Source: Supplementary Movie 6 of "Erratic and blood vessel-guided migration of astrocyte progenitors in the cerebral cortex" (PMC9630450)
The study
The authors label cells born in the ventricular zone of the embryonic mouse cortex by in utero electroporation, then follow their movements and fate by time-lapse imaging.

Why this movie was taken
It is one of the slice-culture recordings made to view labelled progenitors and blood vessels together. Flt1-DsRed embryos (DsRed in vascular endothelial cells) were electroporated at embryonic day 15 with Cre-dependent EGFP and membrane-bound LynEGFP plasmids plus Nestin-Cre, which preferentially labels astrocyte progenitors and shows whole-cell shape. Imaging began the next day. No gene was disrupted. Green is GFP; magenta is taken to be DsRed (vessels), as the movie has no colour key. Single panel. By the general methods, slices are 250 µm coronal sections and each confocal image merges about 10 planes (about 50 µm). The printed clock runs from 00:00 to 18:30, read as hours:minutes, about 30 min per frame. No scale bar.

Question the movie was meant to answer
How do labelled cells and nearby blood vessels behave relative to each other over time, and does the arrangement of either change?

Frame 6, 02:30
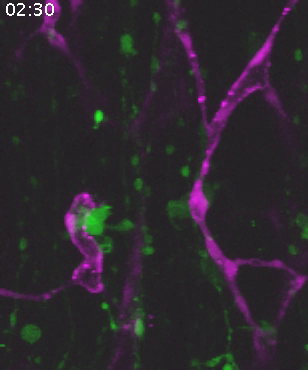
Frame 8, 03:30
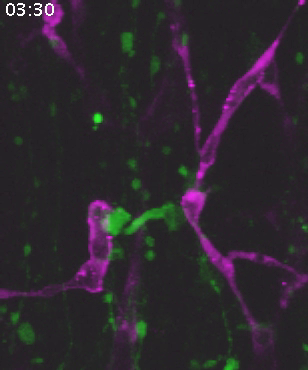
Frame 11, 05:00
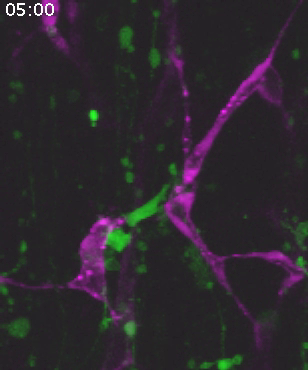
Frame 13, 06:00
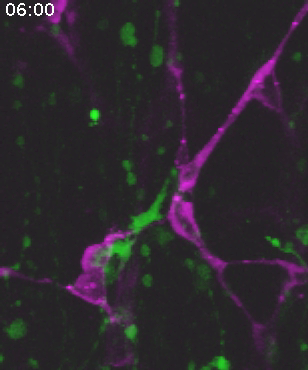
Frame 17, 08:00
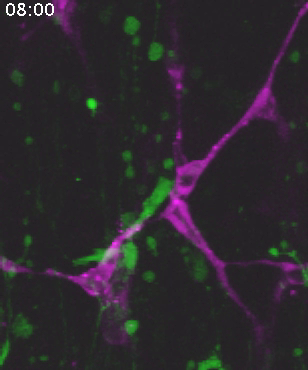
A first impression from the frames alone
A new endothelial bridge forms along a progenitor that had already crossed the gap. Frames show: a GFP process enters the gap at 02:30 and a GFP body spans it by 03:30-04:00. A DsRed protrusion from the first vessel and a fine DsRed thread from the neighbouring vessel appear along the body's flank at 04:30-05:00 and read as one line from 05:30. The line persists to 18:30, after the cell body has moved onto the neighbouring vessel. Established: tip-cell filopodia meet before vessels join, and macrophages or other perivascular cells can assist fusion elsewhere. Inference: an early astrocyte-lineage progenitor may act as a temporary physical or chemical scaffold for vessel joining, reversing the usual reading in which vessels guide progenitors. A shared cue, or chance in a single example, remains possible.

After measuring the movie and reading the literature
Vessels join along a glial cell bridge
In one slice of embryonic mouse cortex, labelled glial progenitor cells stretch between two blood vessels and, about an hour later, the vessels join along their flank; the source paper shows and names this same event.

The order of events is real, but its cause cannot be tested here: there is no ablation, no depth information and no count of gaps without cells.

In Movie 6 a blind-ended vessel faces a neighbour about 80-90 pixels away. A GFP process enters the gap at 02:30, and GFP reaches the neighbour's edge by 03:30-04:00. No endothelial thread was there first: the weakest point on the best DsRed path stays at background through frame 10, then rises and stays raised. The left vessel's front advances, and the neighbour grows a spur of 10-15 pixels at frames 11-12, beyond its own drift. Bleed-through does not explain this.

Several measurements limit the scaffold reading. The blind end already had a filopodium pointing into the gap. The spanning GFP is probably two cells by frame 11. The path hugs GFP more closely than the median of shifted paths in 7 of 7 sampled frames to 14:00, but 8-24% of shifted paths do as well.

Across two movies I count three joins. GFP is in the gap in three of three, but a clear cell-first order holds in one of three. In Movie 7's main join, continuous GFP between the vessels is barely above background until frame 44, while the left sprout starts at frame 41; by eye only a thin process links the cells at frames 39-40. In its earlier join the sprout aimed into the gap before GFP filled it. Movies 4 and 5 show endothelial protrusions with no labelled cell along them, though unlabelled progenitors would be invisible. A shared cue, with the faster cell arriving first, is about as likely as guidance by the cell.

The source paper reports this event. The Results say progenitors bridged neighbouring vessels before these formed a branch along them. Fig. 3f is this very field, with DsRed-only panels. Supplementary Fig. 5 gives the second example, with both vessels extending. The Discussion draws the microglial parallel, and the authors told reviewers that vessel density was unchanged when progenitor migration was impaired. Earlier work had found NG2 glia bridging embryonic cortical vessels and needed for their connections, and astroglia supporting postnatal branching.

What is left is a footnote: in Movie 6 the neighbour also sent a spur, which the Fig. 3f legend omits. The finding is genuine but is the paper's own, so I score it low.

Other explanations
1. Shared cue or shared matrix path; the faster progenitor arrives first. FOR: filopodia aimed into the gap before spanning; progenitors and vessels associate anyway (51% of 168 migrating cells were vessel-guided); protrusions occur without labelled cells. AGAINST: nothing decisive; it also predicts apposition. About 0.4.

2. Chance coincidence in chosen examples. FOR: no denominator; many GFP cells; 8-24% of shifted paths lie as close. AGAINST: GFP in the gap in 3 of 3 joins. About 0.13.

3. Vessel first: an endothelial thread too dim to see. FOR: 30-min frames, 8-bit compressed video. AGAINST: weakest-path intensity at background in frames 1-10. About 0.05.

4. Projection overlap. About 10 planes (about 50 µm) are merged, so different depths cannot be excluded. Long co-path makes pure overlap unlikely. About 0.02. Bleed-through is rejected.

5. The GFP cell is a macrophage. Very unlikely with in utero electroporation and Nestin-Cre (established knowledge); this cell's fate was not tested.

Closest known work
PMC9630450 (source; opened): same movie, same event, same interpretation. What is left as new is only that the neighbour also sends a spur, where the Fig. 3f legend says one vessel extended.

PMC4764555 (NG2 glia, eLife 2015; passages read): embryonic NG2 glia sit at tip cells and bridge neighbouring cortical vessels, and their loss reduces connections. It differs in glial class and, in the passages read, shows fixed tissue rather than a live join. It also summarises Fantin 2010 (macrophages bridging tip cells before fusion), which I did not open; a search did not return it.

PMC3480497 (PLoS One 2012; passages read): blocking astroglial production reduces postnatal branch points by about 43% at P5 and 57% at P7, with no significant change at P3. Later stage, no live bridging in the passages read.

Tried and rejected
GFP bleed into magenta: rejected. Earlier dim DsRed thread: none above background in frames 1-10. Repeated frames and bleaching: none seen. Gap distance at threshold 85 in Movie 6 was not used after about frame 20, because the thin bridge dips below it and the number jumps. Edge positions as proof of two-sided growth: replaced by spur length, because the vessel itself moves. Shifted-path null: supports apposition only moderately, and not in late frames. Movie 7 as a measured repeat of cell-first order: failed. Movies 4 and 5: no joins, so they give no rate, but they show protrusions without labelled cells. Unlabelled progenitors are invisible, so 'no labelled cell' does not mean no progenitor.

